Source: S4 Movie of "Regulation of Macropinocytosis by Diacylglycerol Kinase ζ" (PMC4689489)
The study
The authors ask whether diacylglycerol kinase ζ (DGKζ), an enzyme that converts diacylglycerol to phosphatidic acid, has a role in macropinocytosis, the uptake of fluid in large vesicles formed from membrane ruffles. They use cultured mouse embryonic fibroblasts (MEFs) stimulated with the growth factor PDGF.

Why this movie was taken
To follow DGKζ in a living cell. A wild type MEF was transiently transfected with YFP-DGKζ (green) and NMTD-mCherry (red), a membrane marker made from the membrane-targeting domain of neuromodulin, which targets the plasma membrane and Golgi; overlap appears yellow to orange. Cells were filmed about 24 h after transfection, in 50 ng/ml PDGF-BB (printed as ηg/ml). Imaging began about four minutes after PDGF was added, so 00:00 is probably not the moment of addition. Single merged panel; one of five deconvolved wide-field optical sections, 0.75 µm apart. The clock, read as min:s, runs from 00:00 to 07:15, about 15 s per frame over 30 frames. Scale bar 10 µm.

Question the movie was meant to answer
Where is YFP-DGKζ in the cell relative to the membrane marker, and does this change over time after PDGF stimulation?

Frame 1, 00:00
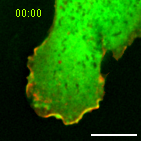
This fibroblast has had PDGF for about four minutes, and its protruding lobe is already ruffling. From other work, activated PDGF receptors drive PI3K and Rac signalling, so branched actin pushes the membrane into ruffles, some of which curl over and seal as fluid-filled macropinosomes. The receptors also activate phospholipase Cγ, which makes diacylglycerol (DAG) in the membrane. DGKζ must reach that membrane to convert DAG to phosphatidic acid, so the movie asks whether and when it gathers at ruffles or on vesicles.

Now most YFP-DGKζ is cytosolic: it fills the thick cell body, fades in the thinner lamella and is excluded from small dark spots, probably organelles or vesicles. NMTD-mCherry outlines the plasma membrane. The two overlap along the scalloped front of the lobe, where one fold is especially rich in DGKζ. One flank has short co-labelled folds as well, while the flank facing the neighbouring lobe carries mainly the membrane marker. Irregular marker-rich patches just behind the front, with DGKζ patches beside them, are probably folds on the dorsal surface.

So some DGKζ seems to be at the active edge already, though a thick fold also holds more cytosol and could brighten without true recruitment. I cannot identify a sealed macropinosome yet, and with no frame from before PDGF, the unstimulated distribution is unknown.

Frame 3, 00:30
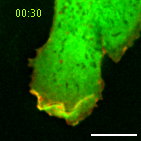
The front of the lobe is now folding up and back: the ruffle has lifted off the rim and swept rearward over the dorsal surface, about 2-3 µm in 30 s, while a thin margin stays out ahead of it, in places more than 4 µm in front of the ridge. Rac-driven actin probably builds these folds, and retrograde flow or bending carries them back. The lower corner, where the irregular patches were, has drawn in and its membrane has gathered into the same ridge; a patch turnover this fast fits dorsal folds.

YFP-DGKζ travels with the ruffle, forming narrow crests alongside NMTD-mCherry and filling the folded zone ahead of it. The flank that had co-labelled folds has flattened to a thin, spiky edge that keeps mainly the marker, so DGKζ goes with folds over plasma membrane in general, though fold thickness still contributes. The two signals lie slightly apart in places, which could simply reflect channels recorded one after the other.

Slim dark gaps beside the ridge may be fluid under a closing fold, but none is a sealed vesicle yet.

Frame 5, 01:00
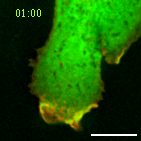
The lobe has dismantled its first ruffle and is already building new ones beside it. The continuous ridge did not travel further back: within 15 s it broadened into a patchy band, and by 01:00 only small clumps rich in NMTD-mCherry remain, with little YFP-DGKζ. They could be collapsed folds or small vesicles. DGKζ fading while marker-rich membrane stays suggests its enrichment is transient, though a flattening fold would also lose cytosol.

On one side of the front, the membrane has rounded into a basin about 3-4 µm across, with both signals along its rim and little DGKζ in its thin centre. It is probably a cup-like ruffle that could become a macropinosome, but closure is not shown. The opposite margin has drawn in and thickened into a DGKζ-rich fold.

The small lobe next door has also broadened and gained a co-labelled edge, so this response recurs at separate sites. The slits farther back persist, so they are probably not products of this ruffle.

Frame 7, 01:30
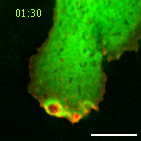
The basin at the front has tightened into a ring, which makes the cup reading stronger and gives the best macropinosome candidate so far. Its rim first drew inward around a mottled, folded interior. Within another 15 s that interior cleared to a DGKζ-poor core about 2 µm wide, probably trapped fluid with marker-bearing membrane above or below it. One section cannot show whether the cup has sealed.

YFP-DGKζ surrounds the core, strongest toward the cell body, with NMTD-mCherry partly inside it. That suits an enzyme on the cytosolic face, perhaps drawn there by DAG, which other work places in macropinocytic cups of macrophages (PMC4310286). A thick cytosolic wall is at least as good an explanation, because untagged YFP in this study's control cell also brightens at ruffles and around cups. The pointed tip between the folds has collapsed into a compact, marker-rich body that excludes DGKζ over about 0.7 µm and has a DGKζ border. It could be a second, smaller cup or tightly packed membrane.

Across the front, the thick fold has bowed back into a fainter, incomplete loop. The neighbouring lobe has lost its co-labelled edge while thin, mainly marker-labelled margins spread there and along the flanks, so DGKζ enrichment remains local and short-lived.

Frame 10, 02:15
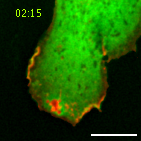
The cup has probably closed and moved inward as a macropinosome, losing its DGKζ rim on the way. The rim broadened but stayed strong at 01:45, then weakened sharply by 02:00 and at 02:15 was no brighter on average than the cell's cytosol, leaving only DGKζ patches beside the vesicle. The DGKζ-free space did not collapse over this time: it became hourglass-shaped at 02:00 and was still about 1.5 µm across at 02:15, now filled with NMTD-mCherry and separated by cytosol from a continuous cell margin. So the rim fades while the body is still swollen, which argues against simple loss of the whole structure. Small marker-rich bodies, also free of DGKζ, and a thin rearward thread surround it. These could be budding or tubulating membrane, but a collapsing, crumpled cup could look similar, and one section cannot prove sealing.

DGKζ thus seems tied to cup formation rather than the later vesicle, perhaps because DAG is used up or actin disassembles, though a thinning cytosolic wall would look the same.

Across the front, the loop widened into a thin outline and then broke into marker-rich specks without becoming a comparable vesicle, while the margin there kept a co-labelled fold. Meanwhile the quiet flank raised a wavy ruffle about 8 µm long, rich in marker with DGKζ along parts of it, so ruffling has spread to a new site.

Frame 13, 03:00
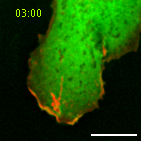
The membrane taken in at the cup is now being remodelled into tubules and small bodies, while DGKζ appears at fresh ruffles instead. The swollen body broke up within 15 s into a beaded cluster whose remaining DGKζ-free cores are under 1 µm, so most of its lumen was lost or divided. Its rearward thread lengthened from about 2 to 5 µm by 03:00 and a shorter arm formed beside it. Steady growth toward the cell body suggests a tubule drawn along a microtubule by motors. In macrophages, macropinosomes recycle membrane through such tubules, but cups that never seal can also send tubules inward along microtubules (PMC8203412), so the thread alone does not prove closure. Better support is a small marker-rich, DGKζ-free body that budded beside the cup and keeps its place in the cluster from 02:15 to 03:00. The cluster and thread carry mainly NMTD-mCherry, and the DGKζ patches beside them have faded, so DGKζ does not visibly stay with this membrane.

The flank ruffle moved inward and dissolved, leaving a thin lamella, and the fold across the tip broke into a lacy, marker-rich strip. The margin just ahead of the cluster then raised a new ruffle, faint at 02:45 and thick by 03:00, with DGKζ along parts of it and at the tip, so enrichment again accompanies active folding, with thickness still a possible contributor.

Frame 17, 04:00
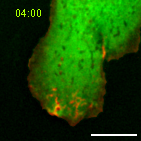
The lobe has run through another ruffling cycle, this time leaving a small vesicle candidate with DGKζ still around it. The new ruffle lifted off the margin and swept back about 2-3 µm within 15 s, carrying YFP-DGKζ, then broke up by 03:30 into two DGKζ-rich folded zones. Beside the old cluster, one zone condensed by 03:45 around a core about 1 µm wide. At 04:00 DGKζ and NMTD-mCherry still rim this core, now slightly inside the margin. It is probably a newly forming macropinosome, though sealing remains unproven.

At the tip, the other zone lost most of its DGKζ and became a branching, marker-rich network without a clear cored cup. Ruffle collapse can therefore leave threads too.

The older thread broke up and the cluster dispersed into separate bodies, probably through membrane fission. One of them, the small DGKζ-free body first seen beside the cup, has kept its identity and moved about 1.5 µm inward since 03:00, passing just behind the new candidate. That persistence and steady inward travel fit a sealed vesicle better than a surface fold. Deeper, DGKζ-poor vesicles carrying the marker show no obvious DGKζ rim, again suggesting early, transient association.

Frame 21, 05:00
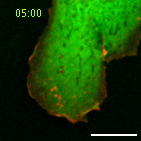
The lobe has started another ruffle cycle at a fresh stretch of margin, and YFP-DGKζ has again appeared there. The new fold rose beside the tip by 04:15 as a co-labelled rim, thickened into a DGKζ-rich crest by 04:30 while that margin drew in, and buckled into a curl about 2 µm across by 04:45. The opposite side of the tip gained a co-labelled edge too. By 05:00 both had thinned, leaving no clear cored vesicle, so this round probably ended in flattening.

The small candidate from 04:00 lost its core and most of its DGKζ rim within 15 s, becoming a marker-rich clump and then a chain of small bodies. I now trust it less as a macropinosome: it may have shrunk, collapsed unsealed or left the section.

The branching network almost vanished, as expected if collapsed folds rejoin the surface. Several marker-rich bodies and the deeper vesicles persist without visible DGKζ enrichment, so these are more likely internalised and, as before, DGKζ seems tied to active folding.

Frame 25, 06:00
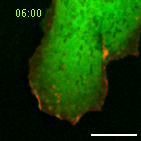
The lobe is between large ruffles: the previous folds have flattened, and YFP-DGKζ has largely left the front with them. By 05:15 the curl beside the tip had become a thin lamella, which then withdrew. Edge activity has since moved to the flanks. On one, a narrow marker-rich band formed by 05:30 and had shifted about 2-3 µm along the margin toward the tip by 06:00; on the other a fainter band came and went, and the tip itself gained a short one by 05:45. They are probably upturned membrane at early or low folds. DGKζ follows the main band only weakly, at most about 1.3 times the lamella behind it, with clearer co-labelled patches at its rear end and at small folds near the tip; the crest at 04:30 reached nearly 1.8. So an active edge need not be rich in DGKζ: enrichment may need larger or longer-lived folds, or their thickness may help create it. Bleaching has dimmed YFP across the whole cell by nearly 30%, more than the marker, which exaggerates how marker-rich late edges look but does not explain this local difference.

The chain of marker-rich bodies briefly drew into short rods, then separated into smaller, dimmer dots, fitting fission of internalised membrane. The deeper vesicles persist without a DGKζ rim, and no new cup has formed.

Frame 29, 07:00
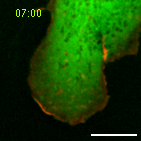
The lobe is now spreading more than folding, and YFP-DGKζ stays mostly cytosolic with no lasting crest or cup. The flank band swept round to the stretch before the tip by 06:15. There it briefly formed the outer wall of a shallow basin about 4 by 2 µm, with a thin centre and a faint co-labelled inner rim, resembling the start of the earlier cup. By 06:30 the basin had opened out and flattened without closing, so a weak fold can start a cup and fail. The opposite flank raised a band about 5 µm long at 06:15 that also faded within 15 s. A new band rose before the tip by 06:45, and by 07:00 it was a sharp arc about 5 µm long. Bands rebuilt this quickly suggest bursts of edge actin assembly, with membrane turned slightly upward. The arc carries mainly NMTD-mCherry, with DGKζ close to the level of the lamella behind it, so again a low, active edge gathers little DGKζ; faint co-labelled specks behind it may be small dorsal folds.

Across the tip, the lamella filled the notch by about 1-1.5 µm, rounding the lobe, while the flank nearest the cell body withdrew to a thin process. Protrusion is therefore redistributed, not lost.

The scattered marker-rich dots dwindled to two or three, through fusion, shrinkage or movement out of the section. The deeper vesicles persist without a clear DGKζ rim, although one now overlaps some DGKζ signal, perhaps just surrounding cytosol.

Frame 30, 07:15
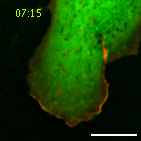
The lobe ends the movie with its edge activity spread to both sides of the tip. Within 15 s the sharp arc dimmed and lengthened to about 8-9 µm, while the opposite margin changed from a ragged edge to a smooth, marker-rich band about 7 µm long. The tip pushed out a rounded bulge about 3 µm wide. Actin-driven protrusion is probably still being restarted around the rim, so the PDGF response continues.

YFP-DGKζ traces parts of both bands, but modestly, at most about 1.4 times the lamella behind them, and builds no thick crest or cup. Separate marker-rich vesicles still lack a DGKζ rim.

Across the movie, DGKζ stays mostly cytosolic, gathers briefly with membrane at large folds and around the best cup, and fades as these collapse or move inward. YFP dims by about a third through bleaching, but the enrichment fades relative to nearby lamella too. The timing would fit a role early in macropinosome formation. The movie does not establish recruitment, however: untagged YFP in the study's control cell brightens about as much at its ruffles and cups, so thicker cytosol could produce the pattern seen here. Neither enzyme activity nor fluid uptake was measured in this movie.

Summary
PDGF drives actin-based protrusion and membrane folding, and from other work some folds close into macropinosomes. PDGF receptors also activate phospholipase Cγ, producing the diacylglycerol that DGKζ converts to phosphatidic acid. This fibroblast's lobe was already ruffling at 00:00. Its first ruffle swept rearward by 00:30 and dissolved by 01:00. A basin at the front then tightened by 01:30 into a DGKζ-rimmed cup around a core about 2 µm wide, the best macropinosome candidate. The rim stayed strong at 01:45 and was lost by 02:15, while a DGKζ-free, marker-filled body about 1.5 µm wide sat inside the margin. That body broke up by 02:30 and by 03:00 was a beaded cluster with a thread about 5 µm long, probably a membrane tubule. The cluster later dispersed, probably by fission; one small DGKζ-free body from it moved about 3 µm inward between 02:15 and 04:45. New folds gathered DGKζ around 03:00–04:00 and 04:30, but gave at most one small, uncertain vesicle. From about 05:30 the lobe made mostly low, marker-rich edges and spread, apart from a shallow basin at 06:15 that opened out again, with edge activity on both sides of the tip at 07:15. Closure of any cup was inferred, not shown.

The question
The movie answers this partly. YFP-DGKζ is mainly cytosolic throughout. It overlaps NMTD-mCherry along the ruffled front at 00:00 and 00:30, and most distinctly around the cup at 01:30–01:45. Its distribution does change: by 02:15–03:00 the internalised-looking membrane keeps the marker but has lost visible DGKζ, while a fresh ruffle carries some. At 06:00 and 07:15 the edges carry little. Whole-cell YFP dims by about a third, probably by bleaching, but the loss also holds relative to nearby lamella. DGKζ therefore coincides locally and briefly with folding membrane. True recruitment is not shown. The study's companion movie of a cell with untagged YFP is the relevant control, and there YFP peaks at about 1.6–2.2 times the lamella at early ruffles and cups, against about 1.8–2.0 times for DGKζ here. Thicker cytosol could therefore give this pattern, although one cell of each cannot rule out some recruitment. The movie starts after PDGF and lacks an unstimulated baseline, so it cannot show that PDGF causes the association.

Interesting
First, the candidate macropinosome seems to be remodelled through a long thread (02:15–03:00). This could be microtubule-based tubulation that recycles membrane, but collapsing ruffles left threads too, and in macrophages cups that never seal can tubulate inward along microtubules (PMC8203412). I am moderately sure it is a tubule, less sure the cup had sealed; the small body that persists and moves inward is the better evidence for uptake. Fluid dextran with a sorting-nexin or microtubule marker, with and without nocodazole, would test it.

Second, late active edges form few large folds and gather little DGKζ. The response may shift from cup formation to spreading as PDGF signalling adapts, or fold thickness may set the DGKζ signal, as the untagged YFP control suggests. I am fairly sure of the pattern in this cell, but not of its cause. Filming more cells from before PDGF, with a DAG sensor and a cytosolic volume marker in the same cell for ratio imaging, as done for DAG in macrophage cups (PMC4310286), would separate these.

Third, the cleft between the two lobes gains membrane marker from about 02:00, building a broad patch by 05:30 that persists at 07:15. It could be stored folded membrane or simply a steep cell wall; I am unsure. Three-dimensional imaging or electron microscopy, with osmotic stretch to see whether it unfolds, would tell.

